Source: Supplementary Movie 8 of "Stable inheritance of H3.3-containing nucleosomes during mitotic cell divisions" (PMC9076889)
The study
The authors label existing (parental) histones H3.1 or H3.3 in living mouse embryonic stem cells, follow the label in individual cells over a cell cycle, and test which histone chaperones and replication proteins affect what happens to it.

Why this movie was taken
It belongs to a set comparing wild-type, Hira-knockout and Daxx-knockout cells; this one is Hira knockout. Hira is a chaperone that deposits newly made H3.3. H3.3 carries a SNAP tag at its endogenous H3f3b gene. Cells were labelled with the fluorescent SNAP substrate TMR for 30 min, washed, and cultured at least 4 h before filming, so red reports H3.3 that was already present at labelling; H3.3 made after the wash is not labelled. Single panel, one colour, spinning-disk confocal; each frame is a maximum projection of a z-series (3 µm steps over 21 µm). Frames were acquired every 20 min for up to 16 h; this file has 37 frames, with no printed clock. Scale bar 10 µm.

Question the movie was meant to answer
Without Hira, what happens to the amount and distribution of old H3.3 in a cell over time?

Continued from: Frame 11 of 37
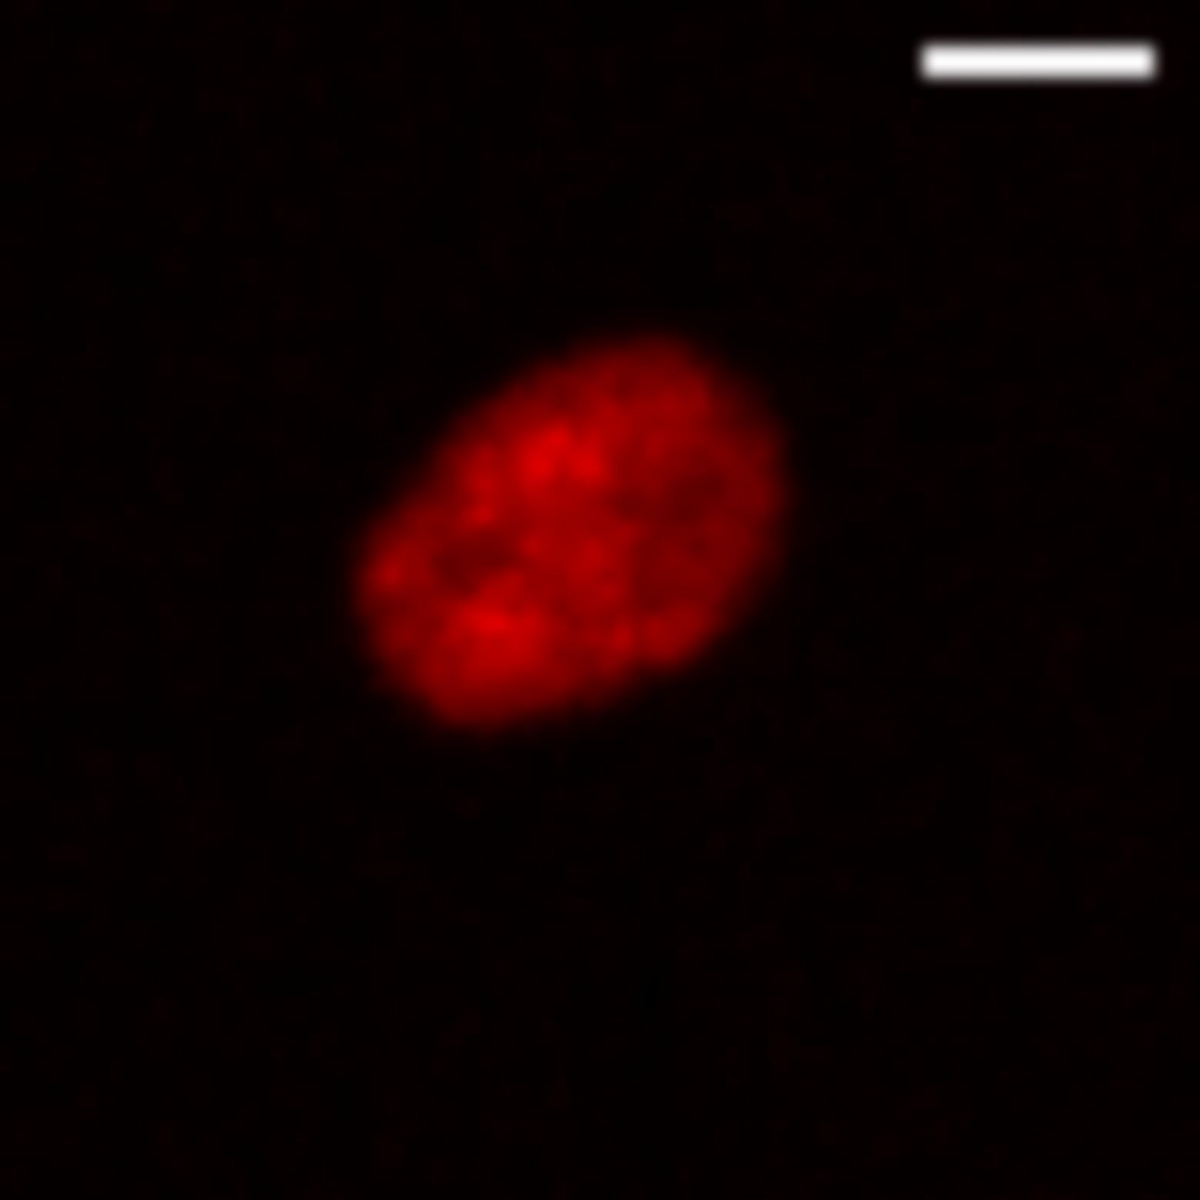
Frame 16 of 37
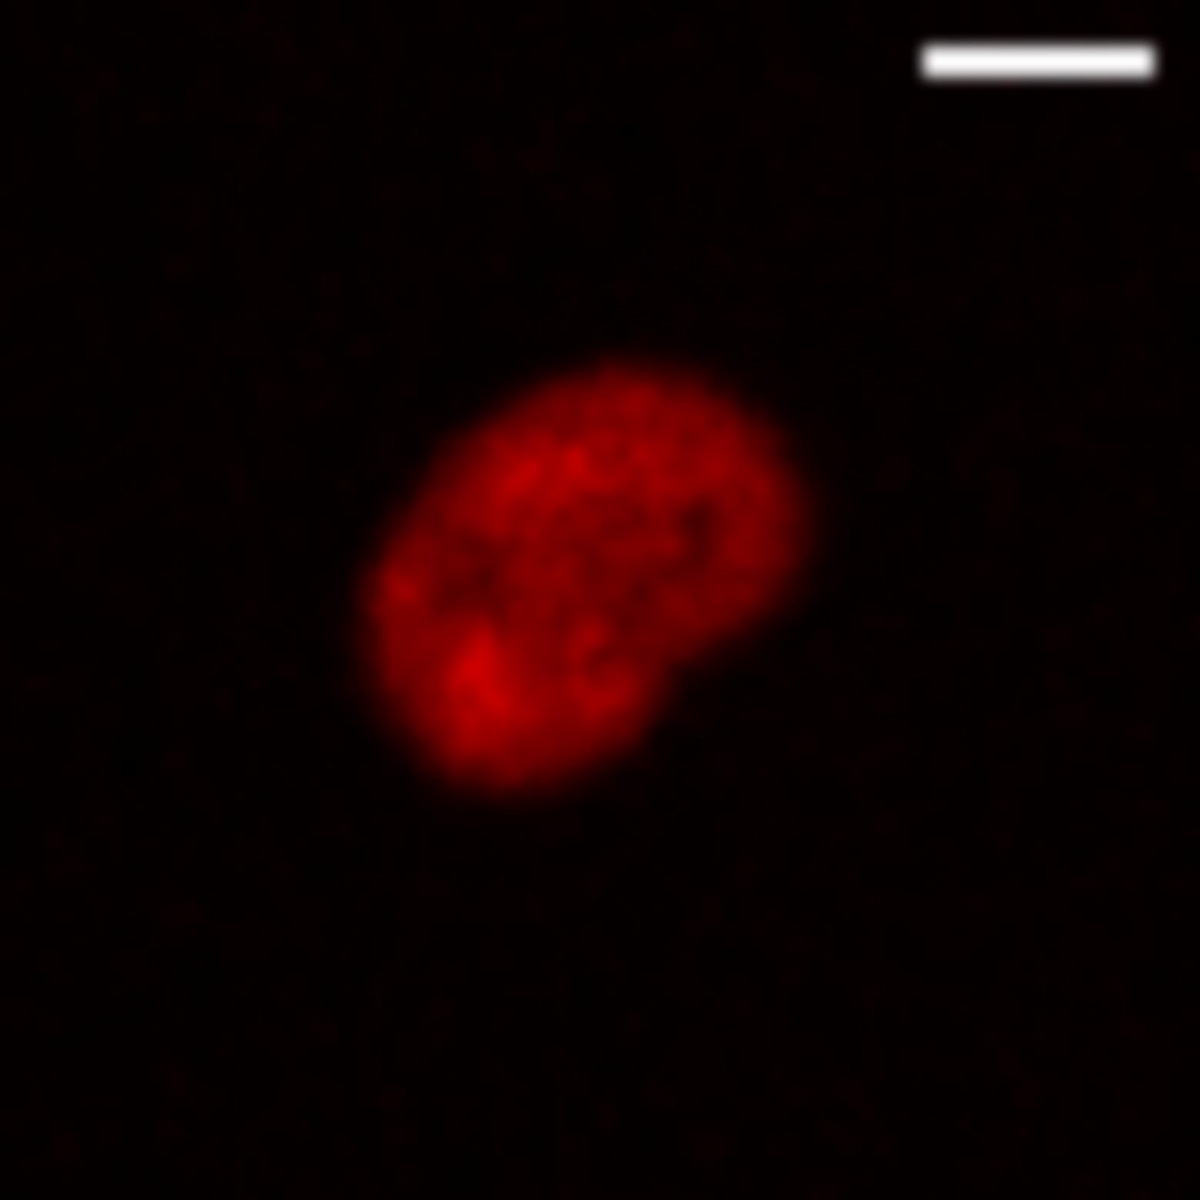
The nucleus stays in interphase, and its soft envelope keeps yielding, now at two sites in turn. After 20 minutes with a nearly smooth outline, it develops a notch beside the nucleolus-like pocket, which lasts about 40 minutes and then smooths out. In the last 20 minutes the opposite side folds in, leaving a kidney shape. Forces moving around a compliant nucleus probably explain this, although a partial turn could contribute.

Chromatin domains outlast these deformations: the H3.3-rich patch beside the pocket persists throughout. The dim zone at the far end now contains a distinct dark pocket, which favours a second nucleolus over simple thinning.

Old H3.3 stays nuclear but is modestly dimmer per unit area, especially through the centre and in the patches along the opposite side. The pool is being spread rather than visibly lost: the projected area rises by about a tenth, average brightness falls by a little under a tenth, and the signal summed over the nucleus stays the same to within a few per cent. A small loss, or a small effect of bleaching, could hide in that margin, but 5 hours without Hira have not drained old H3.3.

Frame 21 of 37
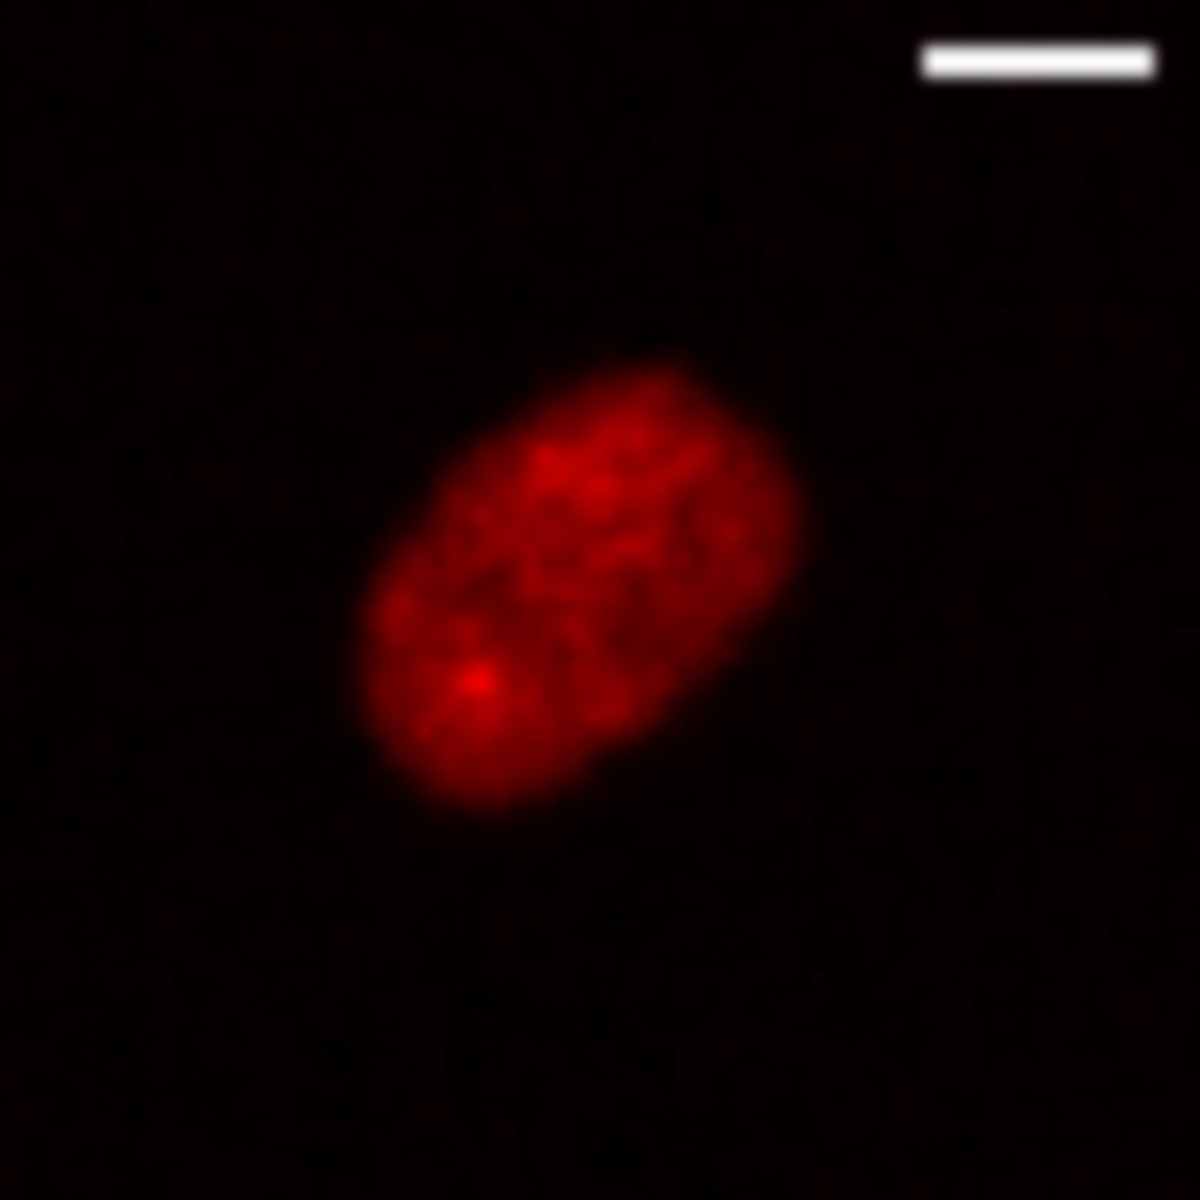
The nucleus stays in interphase, and its fold opens without harm. The kidney-shaped indentation first deepens into a brief waist as the opposite side also dents, then most of it relaxes over the next 20–40 minutes, leaving an elongated nucleus with one blunt corner. Passing forces on a soft envelope still explain this best, and the nucleus barely travels.

The H3.3-rich patch near the nucleolus-like pocket keeps its place but now shows a compact bright core, while chromatin elsewhere looks more granular. The core was also visible an hour earlier and blurred in between, so focus probably explains most of this, rather than H3.3 gathering there. It may be a chromocentre. The dark pockets come and go too, and the texture alone doesn't show that chromosomes have begun to condense.

Old H3.3 remains nuclear and shows no clear further dimming. After about 6 hours 40 minutes without Hira, much of the old pool is still held in chromatin, although a slow exchange remains possible.

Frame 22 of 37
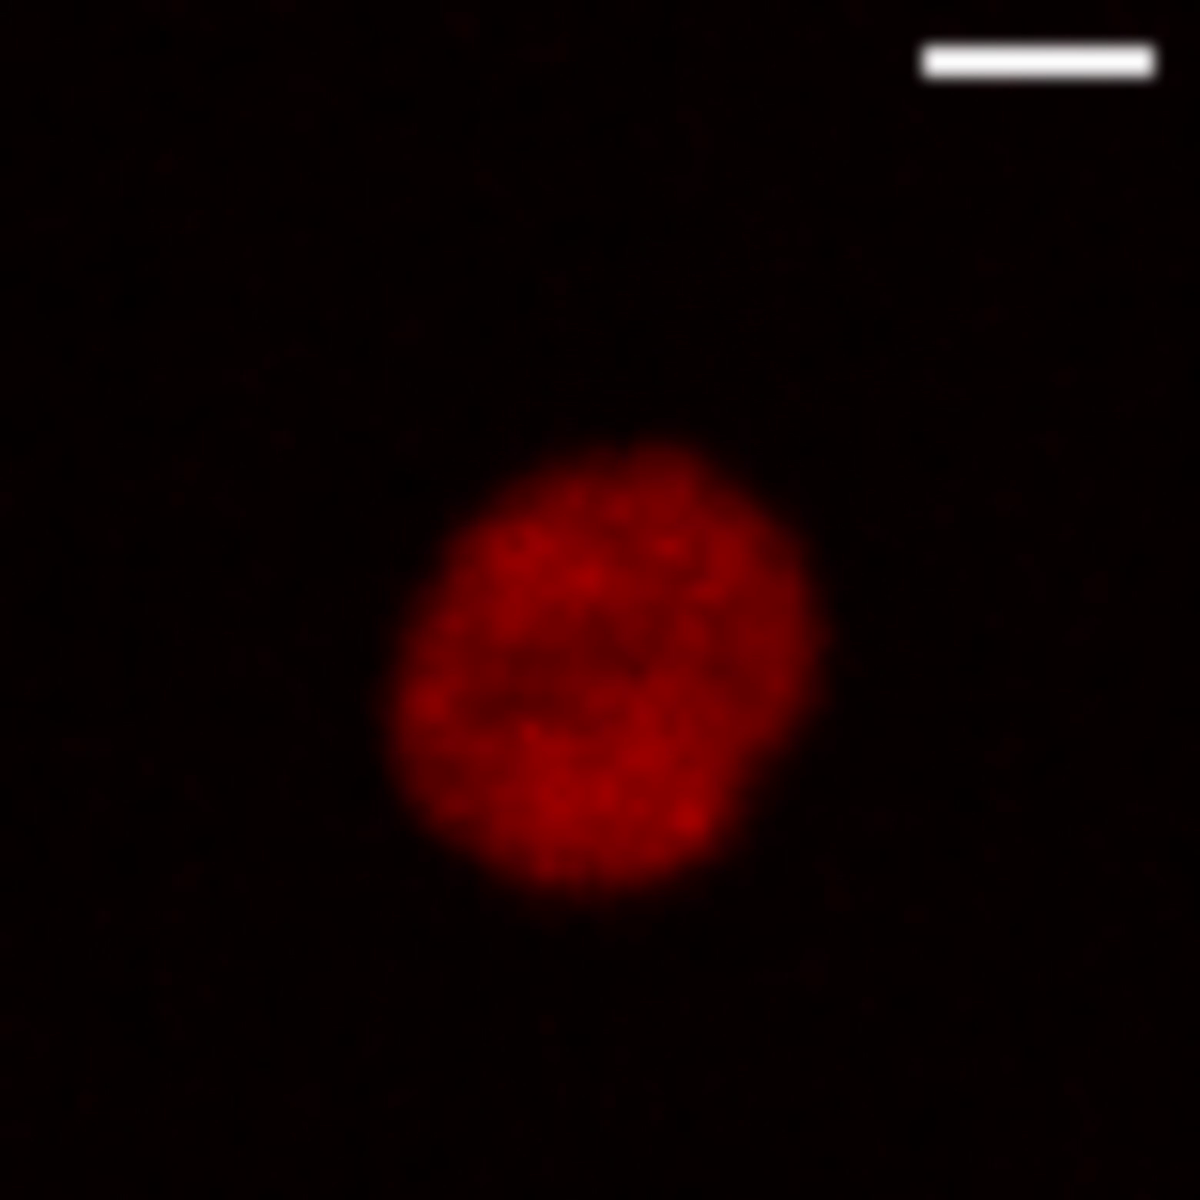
The nucleus pulls back from its stretched form and rounds up within 20 minutes, from roughly 15 by 22 µm to about 17 by 20 µm, as it shifts about 4 µm. The blunt corner is gone, though shallow dents remain on the rim. The projected area rises by about a tenth, too fast for growth alone, so release of tension on the soft envelope, with some flattening or turning, is the better explanation. Rounding can also precede mitosis, but no condensed chromosomes are visible and dark, nucleolus-like zones remain, so this still reads as interphase.

Chromatin now shows old H3.3 as fine, scattered grains. The compact bright core and the dense patches at the opposite end are no longer distinct, and a modest focus sits near the dented edge. Chromatin domains are unlikely to disperse that fast; rotation or a focal shift is more plausible. The peaks drop by about a fifth, yet the signal summed over the whole nucleus does not change, so the old pool has been redistributed within the projection and not suddenly lost without Hira.

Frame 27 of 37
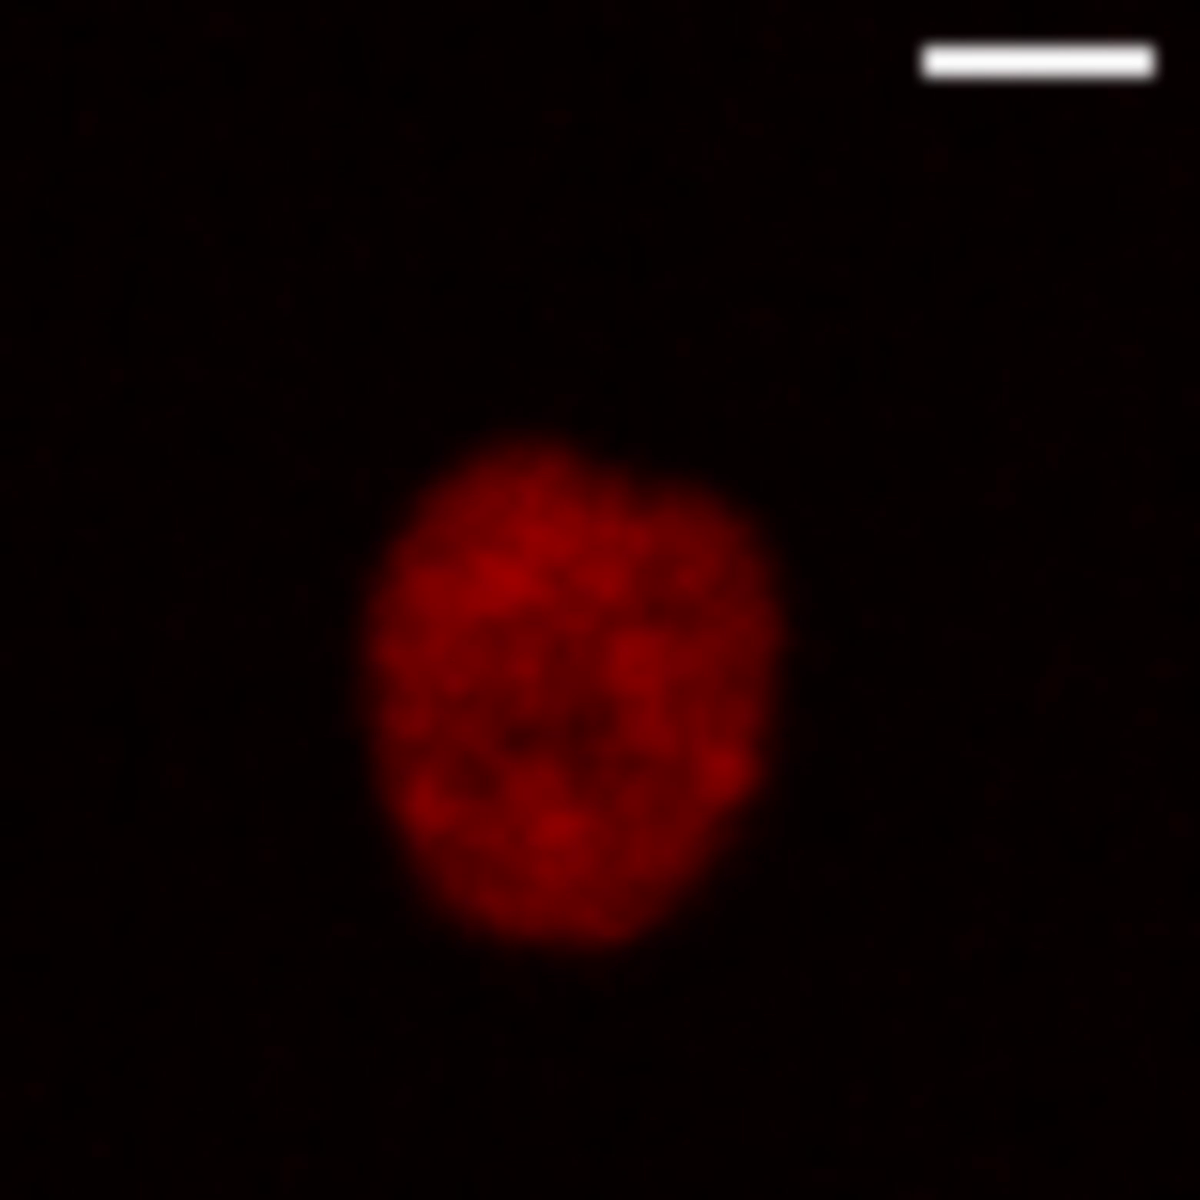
The nucleus remains in interphase and is probably growing: it now spans about 18 by 22 µm, against 14 by 17 µm at the start. Earlier size changes could each be put down to stretching or rounding, but the projected area has stayed large through both shapes, so growth during S or G2 is likely, with flattening the alternative. Its envelope keeps yielding, with two opposing dents forming a waist over the first 40 minutes, relaxing by an hour, and a new notch indenting the far end by the last frame.

Brighter H3.3 foci reappear within the first 20 minutes, which supports rotation or focus, not dispersal, as the reason they had faded. The focus beside the dented edge stays recognisable for most of these 100 minutes, as expected of a stable chromatin domain, perhaps a chromocentre.

Old H3.3 stays nuclear and thins out in step with the enlargement: average brightness falls by about 10% while the projected area rises by about 12%, leaving the summed signal unchanged. After about 8 hours 40 minutes without Hira, spreading over a bigger nucleus is therefore enough to account for the dimming, with no loss of old H3.3 required.

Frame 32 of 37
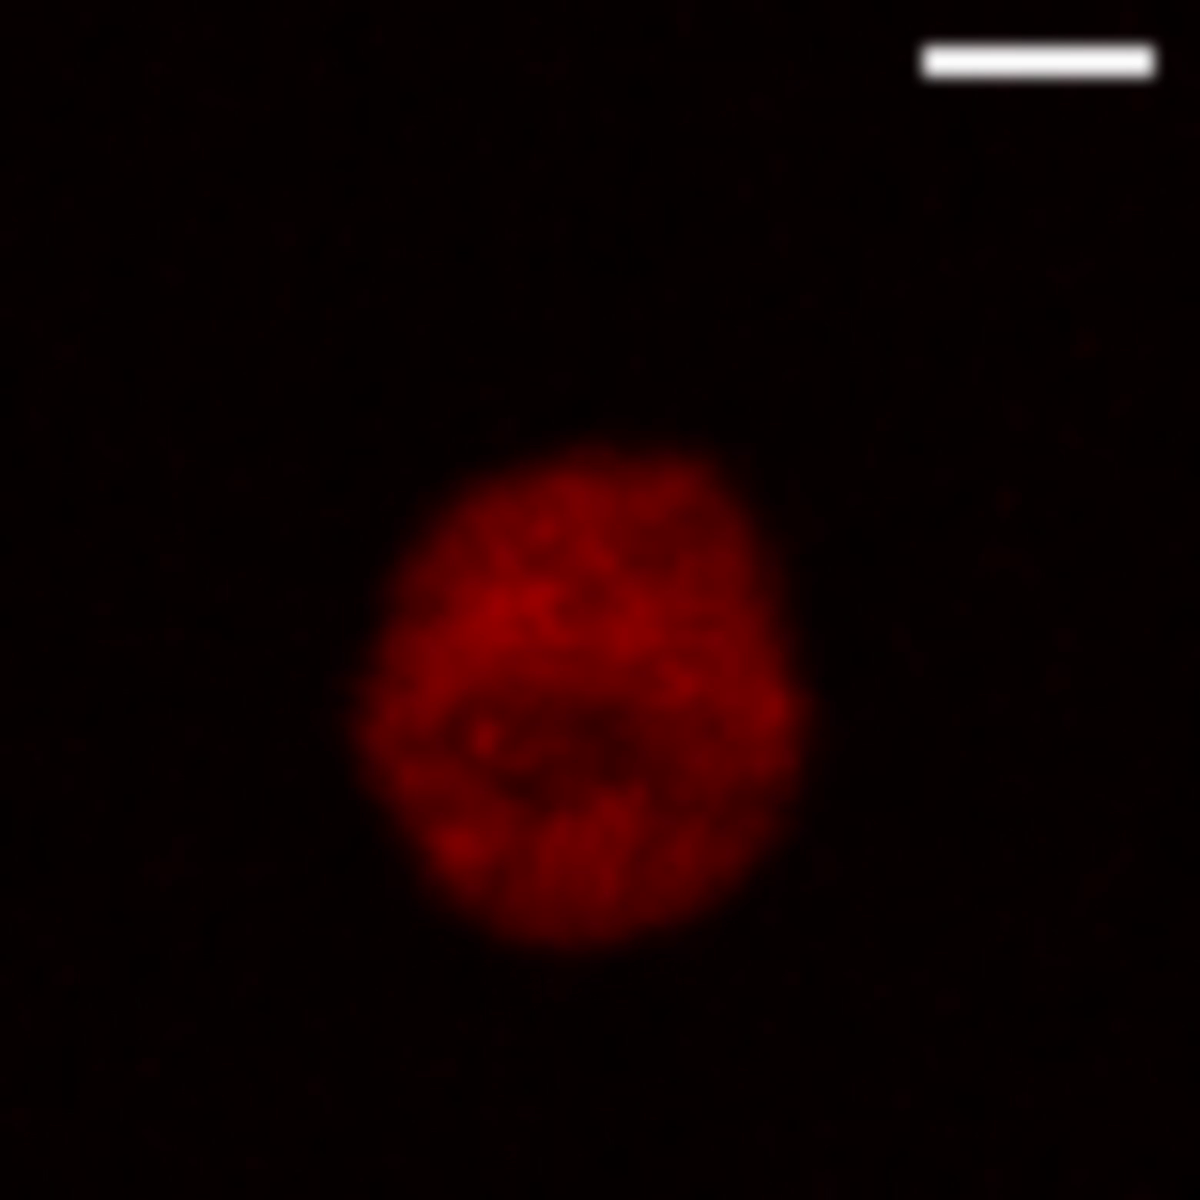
The nucleus is still in interphase, and a large nucleolus-like space comes in and out of view near its centre. Over the first 40 minutes scattered dark pockets give way to one zone about 5–6 µm across, bordered by H3.3-rich chromatin. Twenty minutes later it is smaller, then it blurs almost completely, and it returns as a flattened oval about 7 by 3 µm with a small bright focus inside, perhaps a chromocentre or a strand of chromatin at a nucleolus. Nucleoli may have fused, but a nucleolus would not vanish and re-form this fast in interphase, so turning or flattening probably sets how much of it shows: a maximum projection reveals a pocket only where little labelled chromatin lies above or below it.

The notch at the far end smooths out within about an hour. The H3.3 focus at the rim then sits on a small outward point before that point rounds off; chromatin anchored to the envelope may be moving with it.

At about 19 by 22 µm the nucleus has kept its enlarged size with only slight further growth. Old H3.3 remains nuclear, and its summed signal is within about 5% of its level at the start of this stretch. After 10 hours 20 minutes without Hira, nearly all the measurable old pool is still retained.

